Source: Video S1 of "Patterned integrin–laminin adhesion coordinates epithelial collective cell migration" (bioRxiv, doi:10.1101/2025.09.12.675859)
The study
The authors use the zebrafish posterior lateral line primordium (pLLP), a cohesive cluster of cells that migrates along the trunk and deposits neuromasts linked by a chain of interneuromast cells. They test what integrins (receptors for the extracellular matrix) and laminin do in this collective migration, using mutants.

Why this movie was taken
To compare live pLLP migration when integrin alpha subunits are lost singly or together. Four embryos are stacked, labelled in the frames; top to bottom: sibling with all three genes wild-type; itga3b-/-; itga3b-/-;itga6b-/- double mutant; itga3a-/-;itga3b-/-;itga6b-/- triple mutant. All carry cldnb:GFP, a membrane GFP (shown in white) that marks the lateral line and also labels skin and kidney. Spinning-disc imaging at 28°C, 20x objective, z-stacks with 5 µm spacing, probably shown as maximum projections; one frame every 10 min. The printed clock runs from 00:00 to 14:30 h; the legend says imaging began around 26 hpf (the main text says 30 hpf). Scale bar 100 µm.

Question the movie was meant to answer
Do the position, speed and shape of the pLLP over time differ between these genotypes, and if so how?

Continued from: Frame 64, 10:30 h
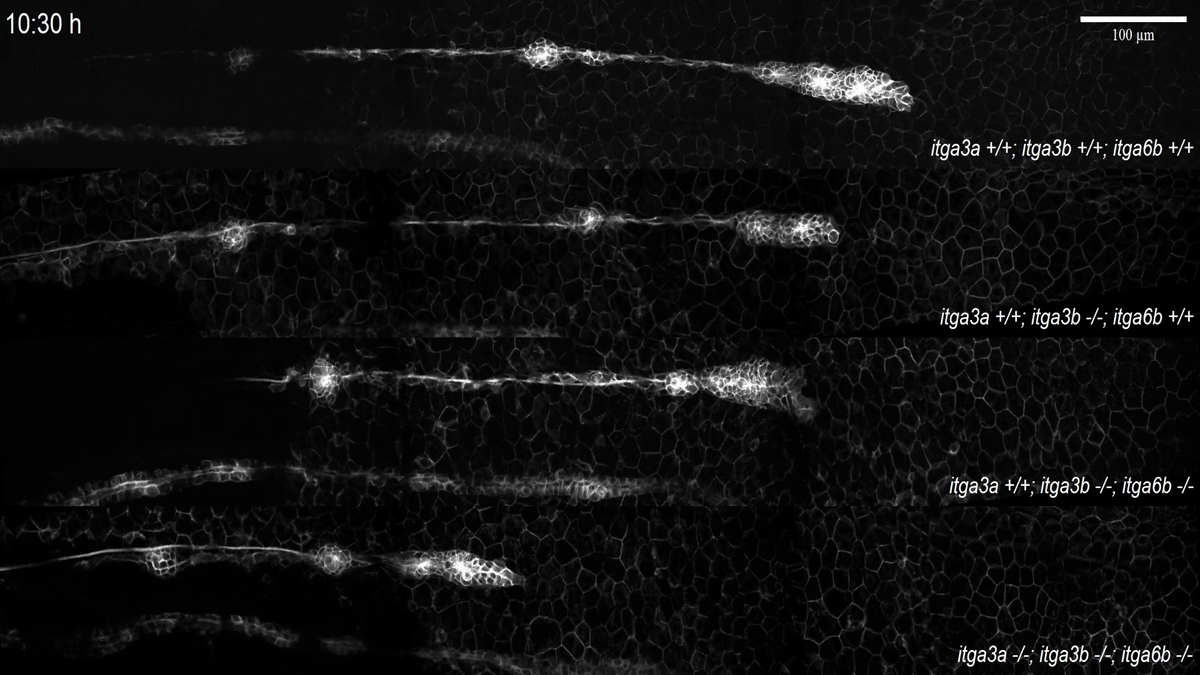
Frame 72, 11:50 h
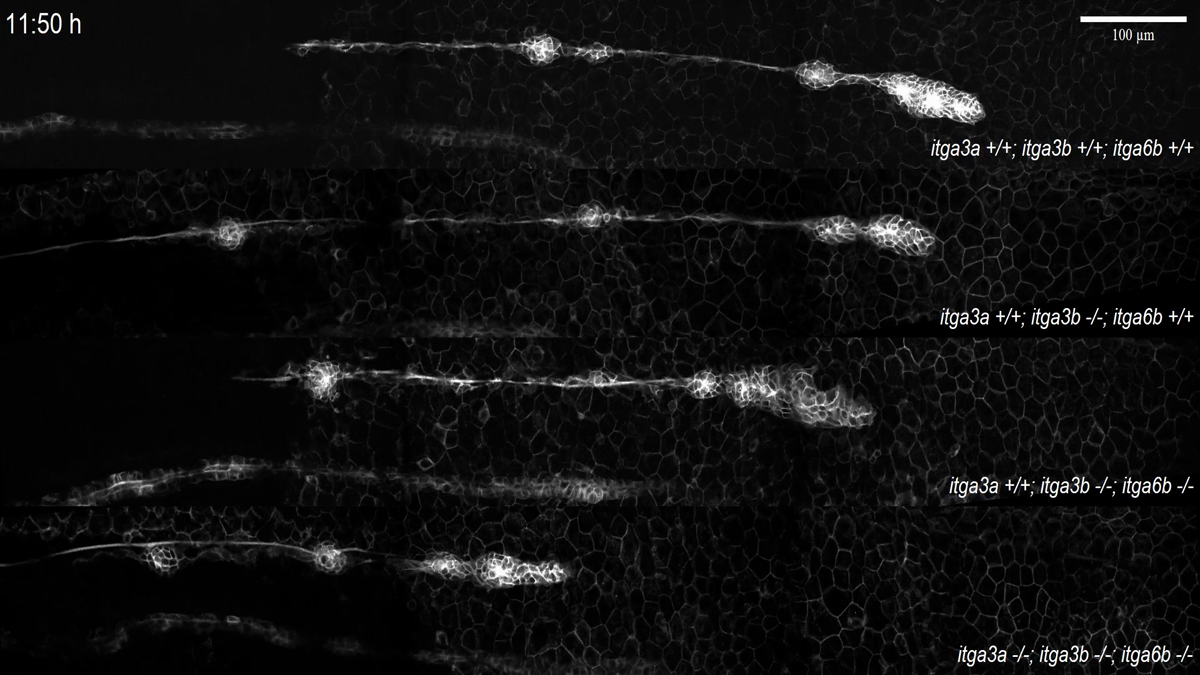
Neuromast deposition proceeds in the wild type and advances in the mutants. The wild-type rear rosette slows after about 11:10 and stops near 11:40 while the main cluster keeps a steady pace, stretching the linking cells into a thin file. The double's rear rosette moves about 20 µm and almost stops by 11:20, nearly completing its second deposition. The itga3b cluster, already small, elongates and speeds up, then pinches into two similar-sized groups by 11:40; the rear one lags but still moves, so a third deposition is starting, not finished.

The double mutant's front gains 55-60 µm, against 65-70 in the wild type and about 90 in the itga3b mutant. It recovers between about 10:40 and 11:20, then slows. Its body stretches by roughly 35 µm, bends, and opens a notch along its dorsal edge as leaders outpace followers, so coordination or packing may be loosening. The wild-type primordium also shifts ventrally, which weakens my steering suggestion.

The triple gains about 50 µm, most of it before 11:20, without rounding up; it is still slowest, but now only just behind the double. Its rear rosette trails behind a forming waist. Alpha3 and alpha6b thus seem to matter more for progress than for rosette separation.

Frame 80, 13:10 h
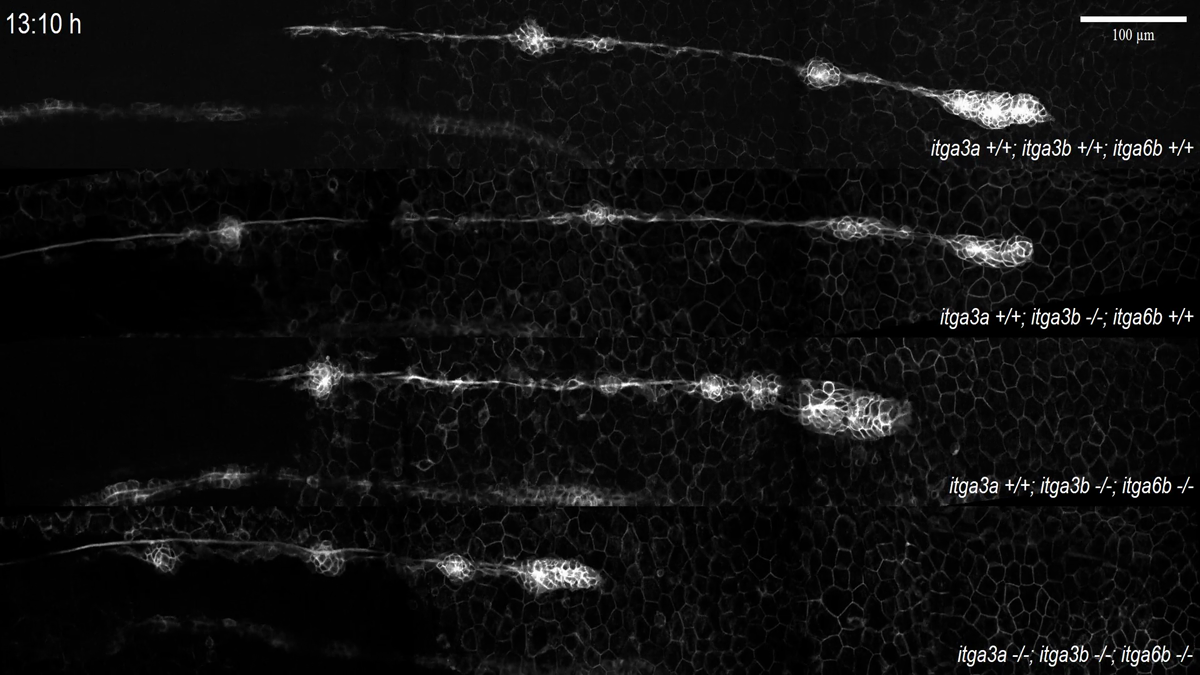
The double mutant's migration falters as it sheds a rosette, weakening the idea that alpha3a alone can dependably replace alpha3b and alpha6b. Its front gains only about 35 µm in 80 min, like the triple's 30, against about 60 in the wild type and 90-95 in the itga3b mutant. It almost stalls between 12:20 and 12:40, then gains about 20 µm. The dorsal notch closes as its body thickens, and rounded cells reappear at the edges, perhaps dividing or loosely held; one at the tip is gone within 20 min, as a dividing cell would be. Another rosette is left just 40 µm from the last one; the image seam may hide linking cells.

The triple's rear rosette stops by about 12:10, completing deposition, while its main body moves on. Its deposited clusters lie 125-160 µm apart, against roughly 270 between the wild type's two larger ones, as expected if deposition timing persists while travel slows.

The itga3b rear group creeps about 15 µm, mostly before 12:10, as linking cells thin, so its third deposition is nearly finished. Its small leading cluster remains fastest, so losing alpha3b alone does not limit speed here.

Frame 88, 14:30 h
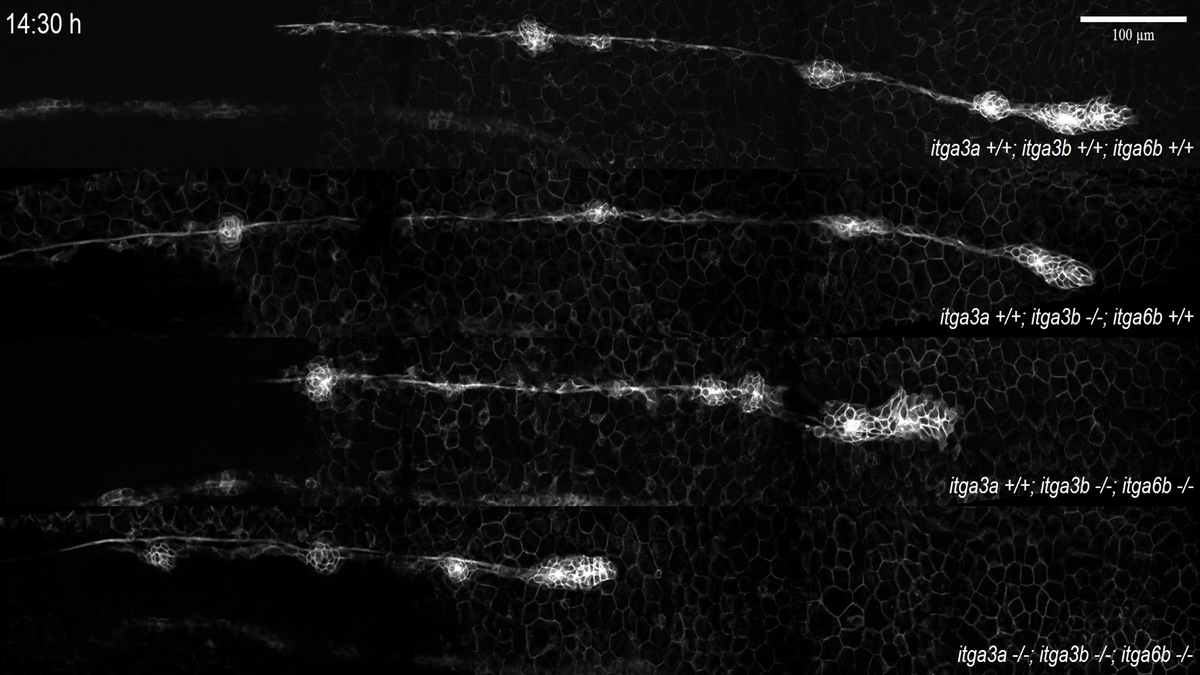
The triple mutant nearly stalls again: its front gains only about 15 µm in 80 min and becomes blunt and broad, against about 80 µm in the wild type, 55 in the itga3b mutant and 45 in the double. It ends nearly 500 µm behind the wild type, yet intact and patterned, so alpha3 and alpha6b matter mainly for sustained progress, probably through grip on laminin.

The double mutant advances without a clear stall, but cells along its dorsal flank fan outward, persistently from 13:40, instead of aligning tailward. This suggests looser edge cohesion or poorly aligned traction. A rounded cell at its tip is no longer distinct by 14:20, fitting transient rounding.

The wild type deposits another rosette, nearly stationary by 14:20, about 160 µm beyond the last. That approaches the triple's spacing and weakens my argument that slow travel explains its closer clusters. The itga3b mutant's third rosette has stopped, completing deposition, while its leading cluster turns ventrally, as the wild type did.

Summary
The lateral line primordium is a cohesive cluster that crawls tailward under chemokine guidance (known from other work) and sheds rosettes as neuromasts. Integrins probably give its cells grip on laminin. All four clusters start level, patterned and intact. The triple mutant lags by 01:00, nearly stalls while rounding up around 01:50-02:40, then moves in bursts, with a long advance from about 07:30 to 11:20 and another near-stall by 14:30. The double mutant keeps near wild-type pace until about 08:50, then slows, bends and fans out along its dorsal flank. The itga3b single mutant slows at times but recovers.

Every genotype deposits clusters joined by thin files. In the wild type they stop near 04:10 (small), 08:00, 11:40 and 14:20; in the triple near 05:00, 09:10 and 12:10; in the single near 04:30, 10:00 and 12:10; in the double near 05:30, 11:20 and 12:30. Deposition thus recurs every 3-4 h in the triple, much as in wild type, despite half the travel. Once deposited, rosettes in all four embryos shift by no more than about 15 µm along the trunk. In these embryos the subunits therefore matter more for sustained progress than for cohesion, overall direction or deposition.

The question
Partly answered. Between 00:00 and 14:30 the fronts travel about 920 µm in wild type, 870 in the single, 740 in the double and 420 in the triple: mean speeds of roughly 63, 60, 51 and 29 µm/h. The triple's deficit is clear at 02:40 and in every later frame shown. Its shape alternates between blunt or rounded (02:40, 14:30) and tapered (10:30), but blunting also occurs in the other mutants; dim image seams make the single's tip near 02:40 and the double's near 09:30 hard to judge. The double's deficit and disordered shape appear late (10:30, 14:30); the single is close to wild type. With one embryo each, small differences are uncertain. In the paper's companion movie (S5), one itga6b-/- embryo keeps full pace with its sibling, so loss of alpha6b alone need not slow the cluster. No itga3a single mutant is shown, so alpha3a's own role cannot be separated from combined loss.

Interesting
1. The triple mutant advances in bursts, with front and rear gaining ground at different times. Remaining adhesions may grip intermittently; because stronger traction has been reported under trailing cells (cited in PMC13405218), front and rear could fail separately. I am fairly confident of the pattern, not the cause. Image leader protrusions and a talin reporter at short intervals, and transplant wild-type cells into the front or the rear to test rescue.

2. The double mutant's dorsal flank fans outward from 13:40, after it leaves two rosettes only about 40 µm apart. Uneven traction might disturb both polarity and rosette spacing; in other work, slowing leading or trailing cells changes rosette number and size (PMC12190344). The fan is clear; a genotype effect is uncertain, and an image seam lies beside the later rosette. Score more siblings, with chemokine and Fgf reporters.

3. The triple's two oldest rosettes come to hang ventral to a smooth strand. The oldest is about 3 µm below it at 06:10 and about 15 µm by 14:30, the next about 7 µm, whereas rosettes in the other embryos stay within about 5 µm of theirs. Much of the gap opens as the strand shifts dorsally. Weak anchoring could let them part, or this may be normal later ventral movement or embryo tilt. The separation is measurable; confidence in a genotype effect is low. Label the nerve, interneuromast cells and laminin, and follow deposited neuromasts in all genotypes.

